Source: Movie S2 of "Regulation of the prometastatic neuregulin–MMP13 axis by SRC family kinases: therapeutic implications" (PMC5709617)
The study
The authors work with human breast cancer cell lines and ask how they respond to neuregulin (NRG), a growth factor acting through HER receptors, and whether the tyrosine kinase inhibitor dasatinib alters signalling, matrix metalloproteinase 13 production, proliferation, migration and invasion.

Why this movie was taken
It is one of four movies of a scratch (wound healing) assay, covering cells with or without NRG and with or without dasatinib pretreatment. This one shows MCF7 cells given NRG (10 nM according to the general methods) without dasatinib. A confluent monolayer was scratched with a pipette tip to make a cell-free area. Single panel, transmitted light in greyscale (it looks like phase contrast), with no fluorescent marker. The first frame has cells at left and right and the scratched area between them. Images were taken every 2 h after NRG addition, for at most 48 h; the file has 19 frames. No clock or scale bar is visible, and the exact time span is not stated.

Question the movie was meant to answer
How do the cells at the edges and the width of the cell-free area behave over time in the presence of NRG?

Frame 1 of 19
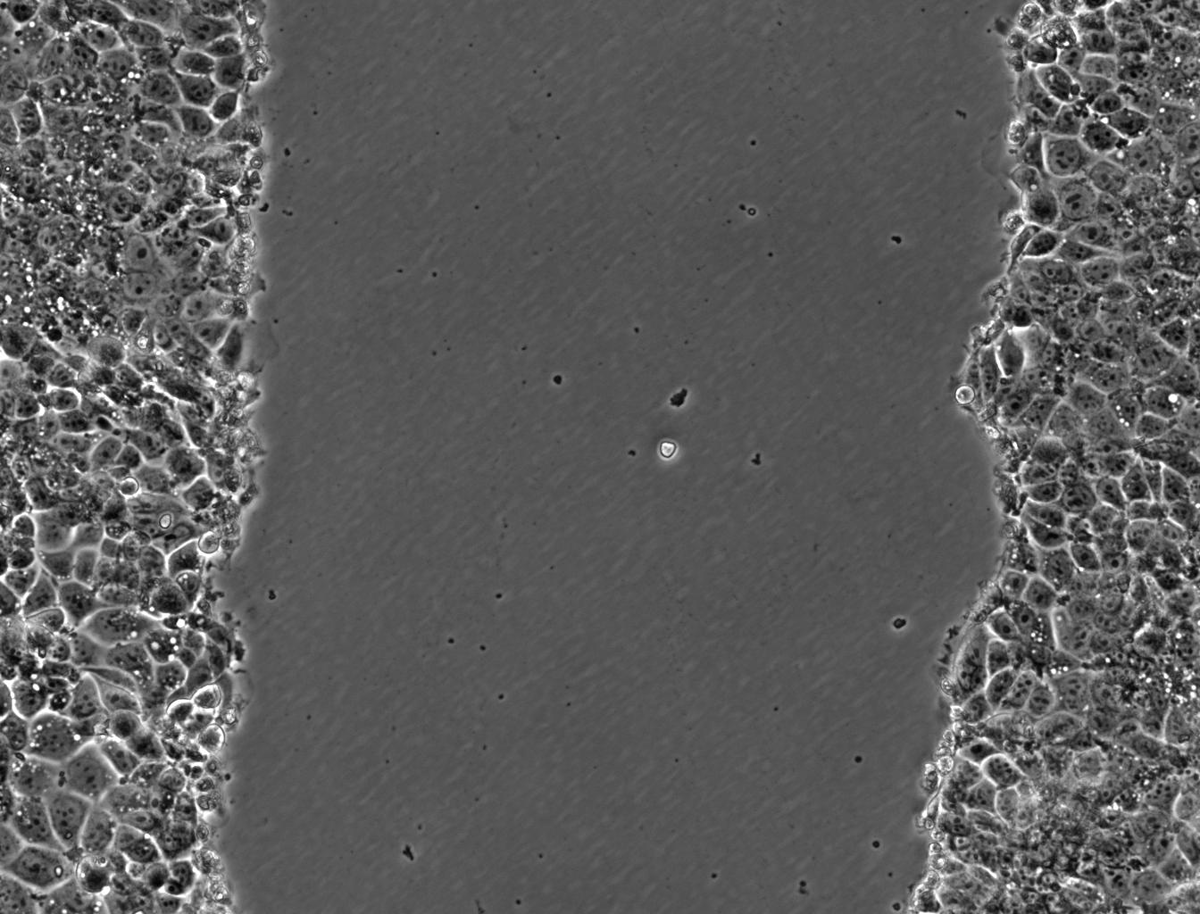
MCF7 cells are luminal breast cancer cells that still behave like an epithelium, and here they form two cohesive sheets facing a strip of bare substrate. Within each sheet the cells pack as tight polygons with phase-bright borders, consistent with the E-cadherin junctions known in this line. Such contacts normally restrain movement, and MCF7 cells are known to migrate slowly without stimulation.

Scratching removes neighbours on one side, so border cells gain free space in which to extend lamellipodia, grip the substrate and pull on the cells behind. Neuregulin should strengthen this response: in other work it binds HER3 or HER4, which pair with HER2 and drive PI3K/Akt, ERK and Src-family signalling toward actin remodelling and proliferation. Without dasatinib, that kinase output is left uninhibited, so the movie tests how far NRG can drive the edges inward. Spreading and division could also narrow the gap, so closure alone won't prove migration.

At this starting point the response has barely begun, if at all. The gap spans about 60% of the field and holds only scattered particles and one small rounded, phase-bright body, probably a detached or dying cell. Both margins are ragged and lined with small refractile bodies, probably cells damaged by the tip, and no broad lamellipodia extend from them.

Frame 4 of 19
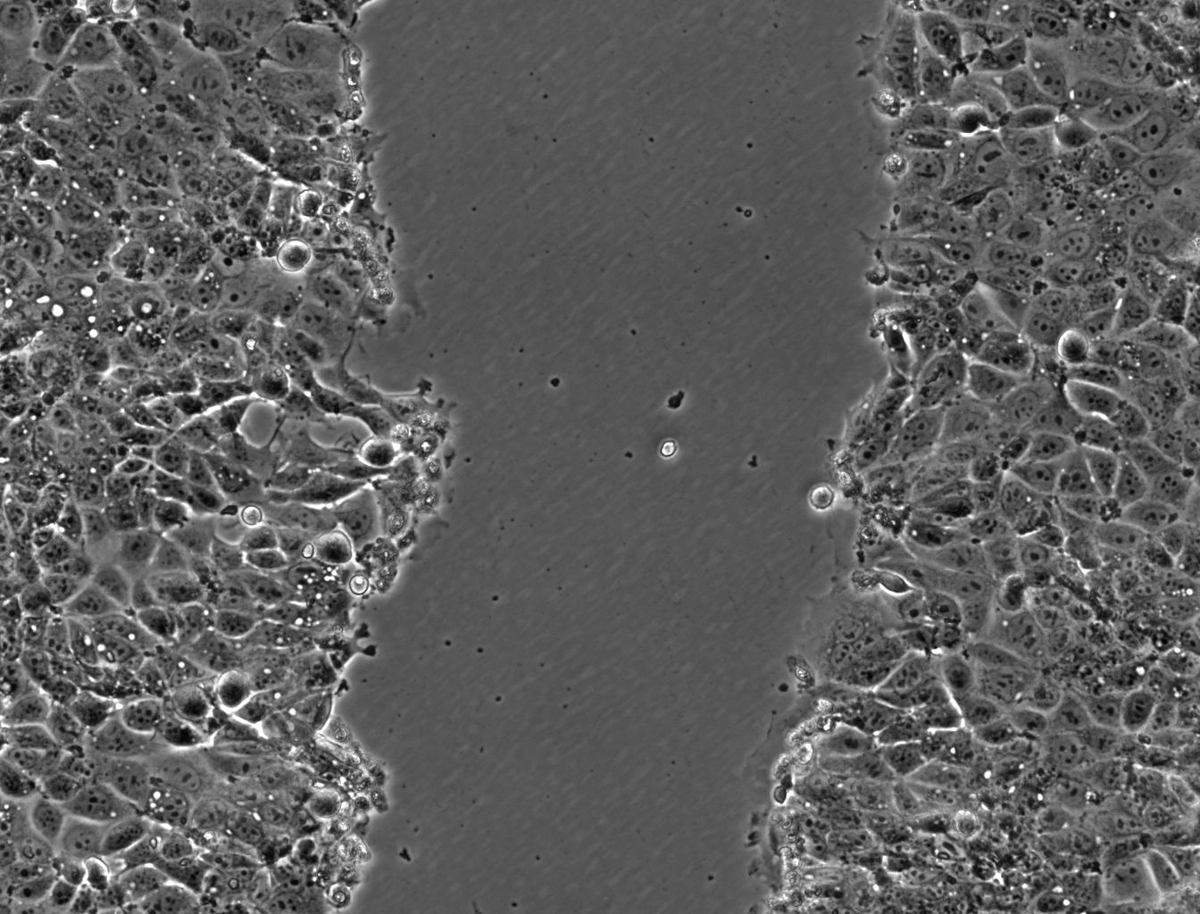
Both MCF7 sheets are now advancing as cohesive fronts, shrinking the gap from about 60% to about 37% of the field in three intervals (nominally 6 h). Particles on the bare substrate stay put, so the cells really move. The first interval is the fastest, taking about 10% of the field, and the next two take 6 to 7% each; release from crowding may add to that early burst.

Cells behind the borders flatten first: their bright outlines dim and their nuclei become easier to see, consistent with spreading as packing relaxes. In the leading bulge of one sheet, cells then stretch toward the gap and openings form between them, which suggests that forward pulling outpaces the cells' ability to stay joined. Crowding from division would not readily open such holes, and MCF7 cells usually need a day or more to double, so spreading and traction probably dominate. Opposite the bulge, one spindle-shaped cell appears just ahead of its border at frame 3 and is round by frame 4, so a cell can leave the sheet.

The refractile, probably damaged cells ride forward with the margins. NRG-driven HER signalling plausibly powers this: in the companion movie of unstimulated cells, the gap loses only about 6% of the field over the same three intervals.

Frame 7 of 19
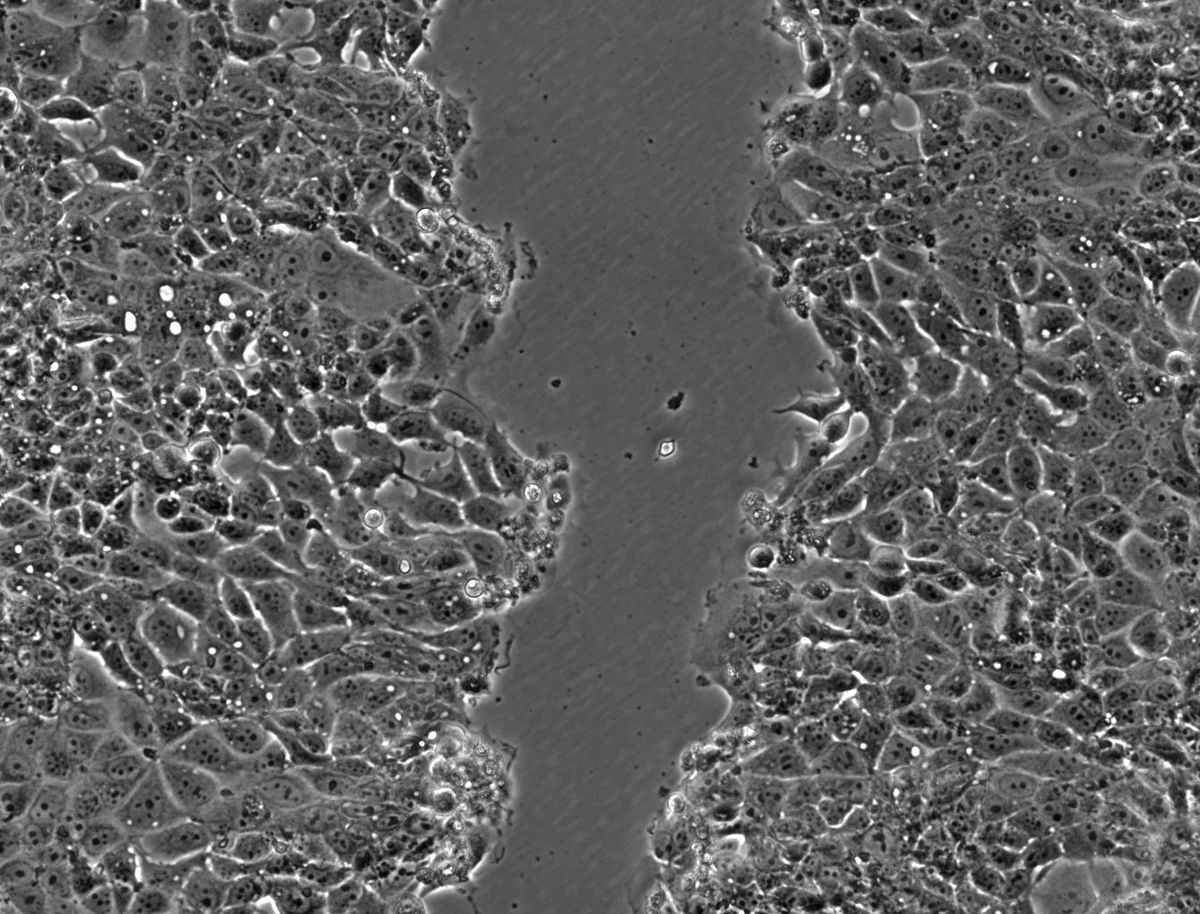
The MCF7 sheets keep closing as coherent fronts, cutting the gap from about 37% to about 19% of the field, somewhat more slowly with each interval. Their edges advance unevenly. A broad, flat cell with a thin lamella leads one part of the front opposite the bulge, probably gripping the substrate and pulling on its neighbours, while a nearby stretch stalls and ends with spindly cells extending protrusions into a bay. What is probably the same lone cell that rounded up ahead of that sheet becomes teardrop- and spindle-shaped again at frames 5 and 6, then rounds a second time as the sheet catches up. Rounding twice within about 6 h without producing two cells fits gain and loss of adhesion better than mitosis.

Behind the bulge, cells several rows deep lengthen toward the gap, so movement involves more than the border row. Openings there shrink and shift as cells spread into them, while others appear farther back in both sheets. Junctions therefore seem to loosen locally and the sheet partly repairs itself, short of wholesale scattering. Such remodelling fits HER-driven motility, but this movie cannot separate NRG's contribution from the wound response.

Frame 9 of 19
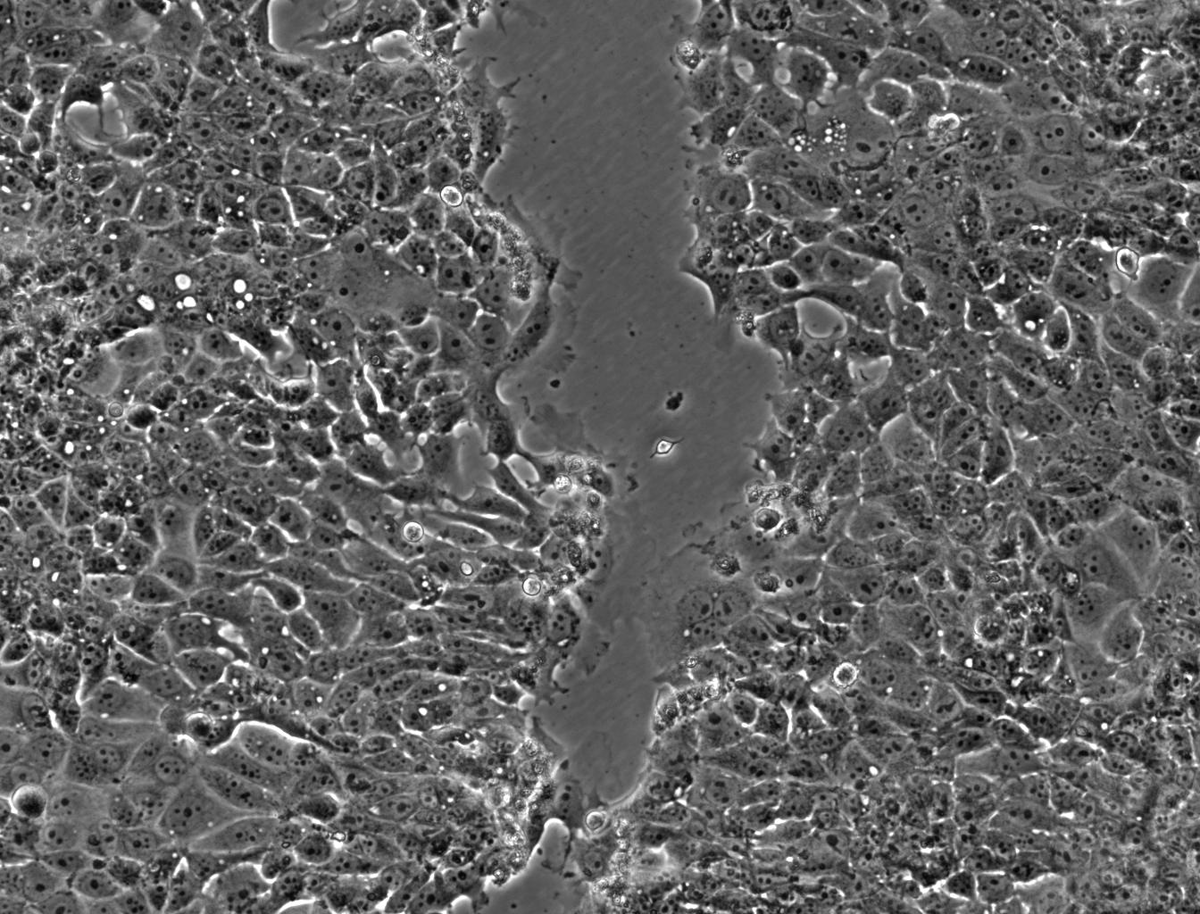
The MCF7 sheets have now met at one site, between frames 8 and 9, where cells and debris-laden borders bridge the narrowest stretch and leave a small bare pocket beyond it. Contact would normally let cells quiet their lamellipodia and build E-cadherin junctions, but phase contrast cannot show whether junctions have formed. The gap drops from about 19% to roughly 11% of the field, a slower average pace than before.

Elsewhere thin lamellae still reach over bare substrate, including from the flat leader cell and into the bay beside the bulge. In the lagging bay opposite, the spindly cells have been absorbed into a more continuous border, so those protruding cells did not scatter.

Behind the bulge, cells form longer, more parallel files aimed at the gap. Openings there widen by frame 8, then partly fill, consistent with continuing traction and junction remodelling. A cell that rounds up beside them at frame 8 is no longer round by frame 9; division or brief detachment are both possible.

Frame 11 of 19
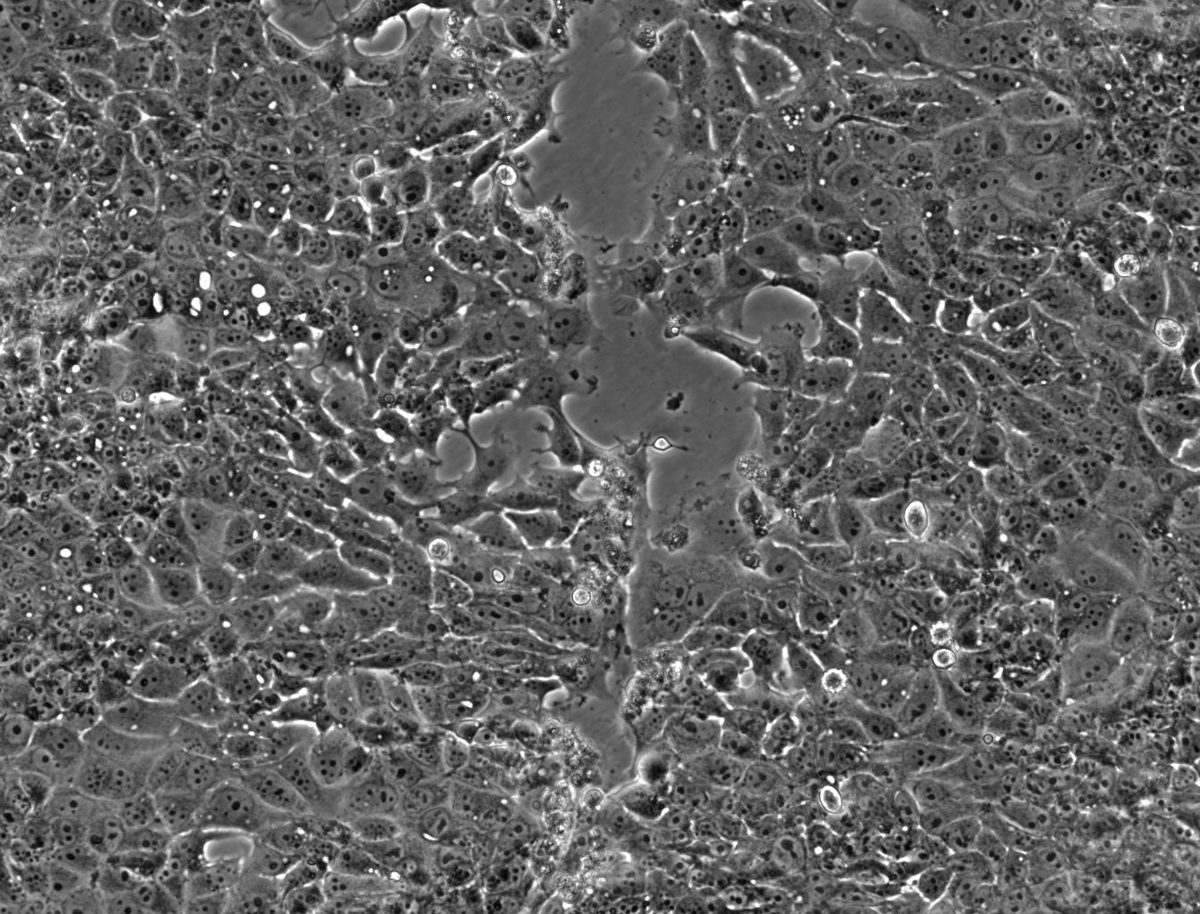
The MCF7 sheets now meet at several places, so the gap breaks into three separate bare pockets and falls from about 11% to roughly 4% of the field. It loses less area per interval than before, as expected when only short stretches of free edge remain. The pocket beyond the first bridge fills by frame 11, the flat leader cell's lamella reaches the bulge along a narrow seam, and cells from both sides bridge a second stretch farther along. A bright line still marks the seam, so contact is clear but firm adhesion is not.

Around the middle pocket, the sheet with the bulge gains ground while the opposite border barely moves. Openings enlarge behind both fronts, consistent with traction still outrunning cohesion, or with cells locally retracting.

Rounded cells become more frequent in the sheet opposite the bulge. An adjacent pair could be new daughters, but at least one has stayed round throughout, which better fits a dying or detached cell. The refractile body in the gap keeps its place and bears thin processes, so it is probably attached rather than floating.

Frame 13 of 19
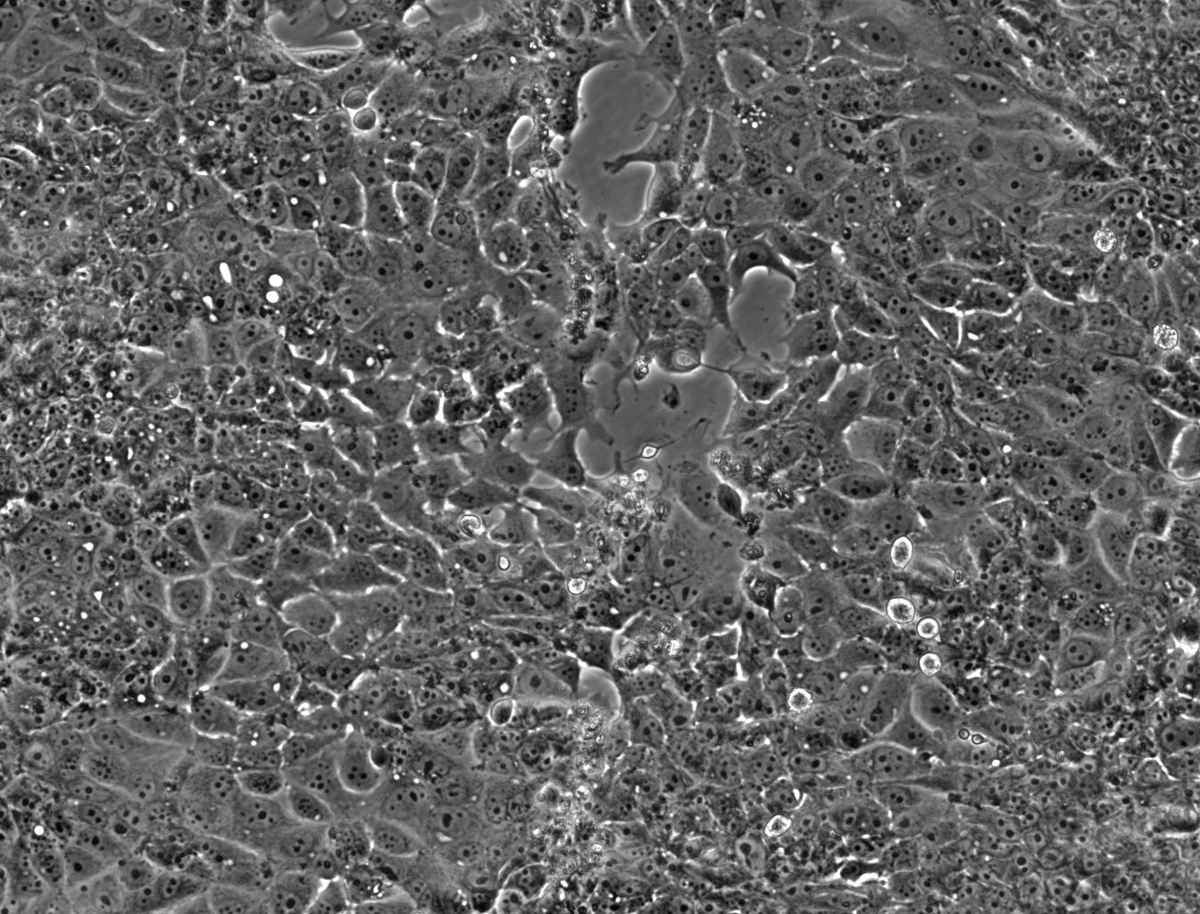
The MCF7 sheets are moving from front advance to healing into one layer, and the gap falls from about 4% to about 2% of the field, mostly in the first interval. Along the seam between the leader cell and the bulge, the bright boundary disappears and flattened cells abut. This suggests that the edges have settled together, perhaps through new E-cadherin contacts, though overlap is possible. Damaged cells carried by both margins collect where the fronts meet.

Behind the bulge, cells become shorter and more polygonal and the openings largely fill. The earlier stretching was therefore reversible, probably easing as contact removes the outward pull. Opposite, one opening widens, then shrinks, so tension persists locally. A cell still extends a branched arm into the largest remaining pocket, showing that free edge still permits protrusion.

A new pair of touching, smooth round cells in the sheet with the bulge is probably a division. In the opposite sheet, another close pair is different: at least one of its cells was already round in frame 11, and both were blebbed at frame 12. These and several others stay rounded for longer than mitosis would normally take, favouring death or detachment.

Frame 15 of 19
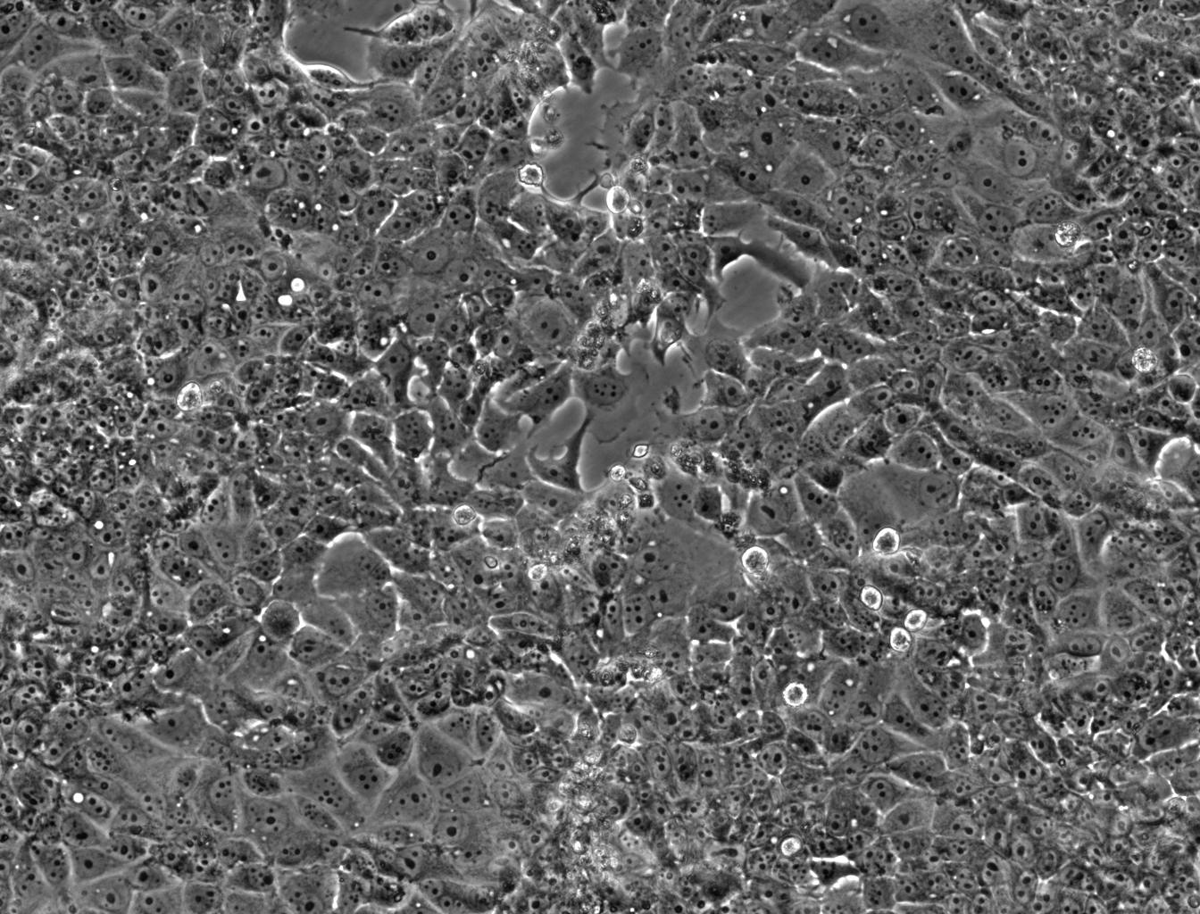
The MCF7 sheets have largely stopped advancing as broad fronts, and the remaining pockets now open and close locally. Bare area falls only slightly, to about 2% of the field. Slower closure is expected as free edge disappears, so it need not mean that NRG signalling is fading. Bright bodies riding on the two sheets still drift toward each other, so convergence persists.

Around the middle pocket, lamellae first withdraw, leaving a smooth, rounded rim, perhaps under contractile actin tension; by frame 15 a broad cell and several jagged protrusions enter it. The neighbouring pocket widens, then shrinks. A flat cell fills an opening in the sheet opposite the bulge, while one behind the bulge's front enlarges, so spreading and retraction coexist.

The branched arm is gone at frame 14, when a large round cell sits nearby at the pocket edge; mitotic rounding or detachment could explain it. The persistent round cells do not respread, strengthening the case for death or lost adhesion.

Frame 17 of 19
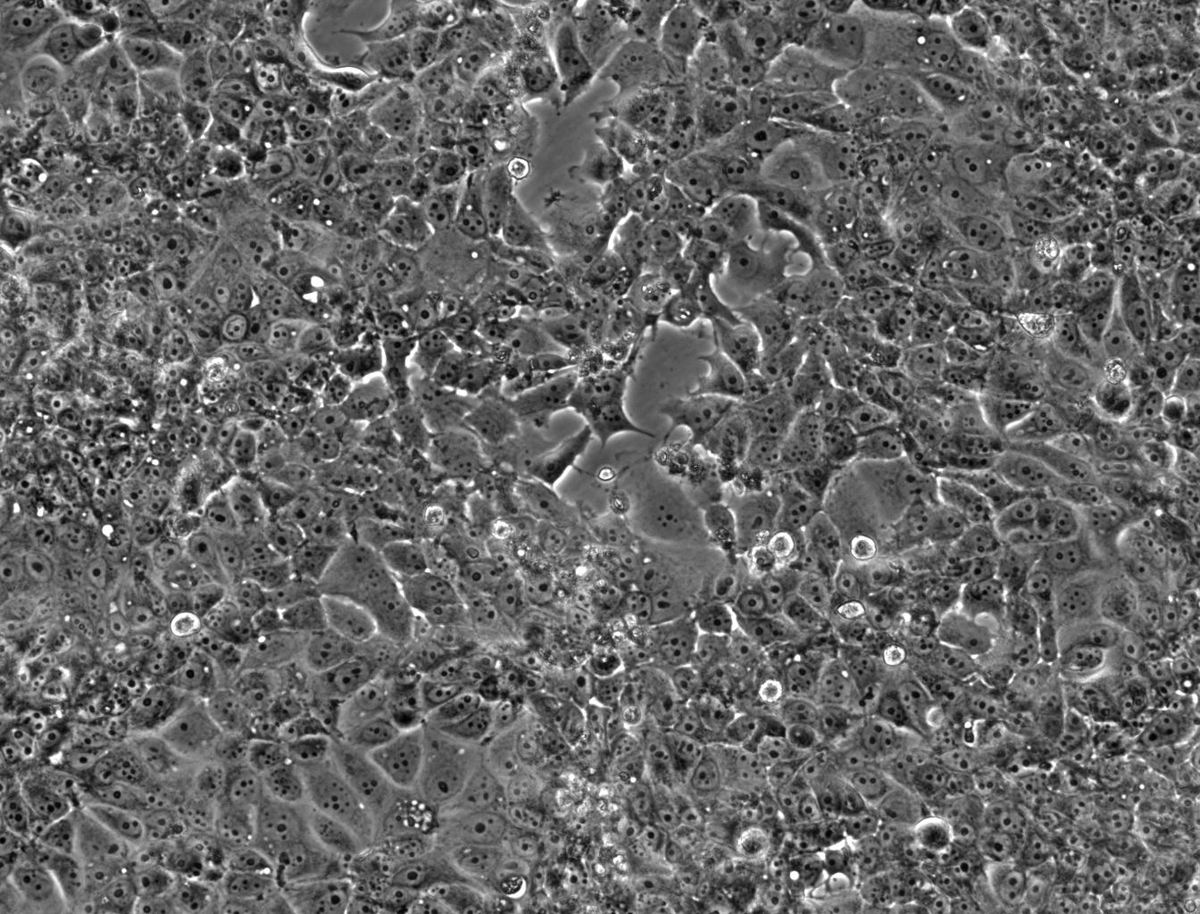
The MCF7 cells are closing the remaining pockets by local spreading, cell by cell, and bare area falls only slightly, to about 1.5% of the field. At the middle pocket, the broad cell and jagged protrusions pull back first, leaving a smooth rim. A very flat cell from the opposite end then spreads in, and a thin process crosses the space and divides it. Another thin cell covers most of the neighbouring pocket. Single-cell lamellae therefore do much of this work, probably gaining or losing ground as adhesion and contractile pull shift. A contractile rim may also help; crawling and actin cables are known to work together in other epithelial gaps (PMC4510701). No pocket here closes steadily like a purse string.

The pocket farther along the seam narrows, then lengthens again, while the opening behind the bulge's front shrinks. Bright bodies on both sheets still drift toward the seam, so inward movement persists. Several round cells ride along without respreading, which fits dying or poorly attached cells better than mitosis. None of this isolates NRG's contribution.

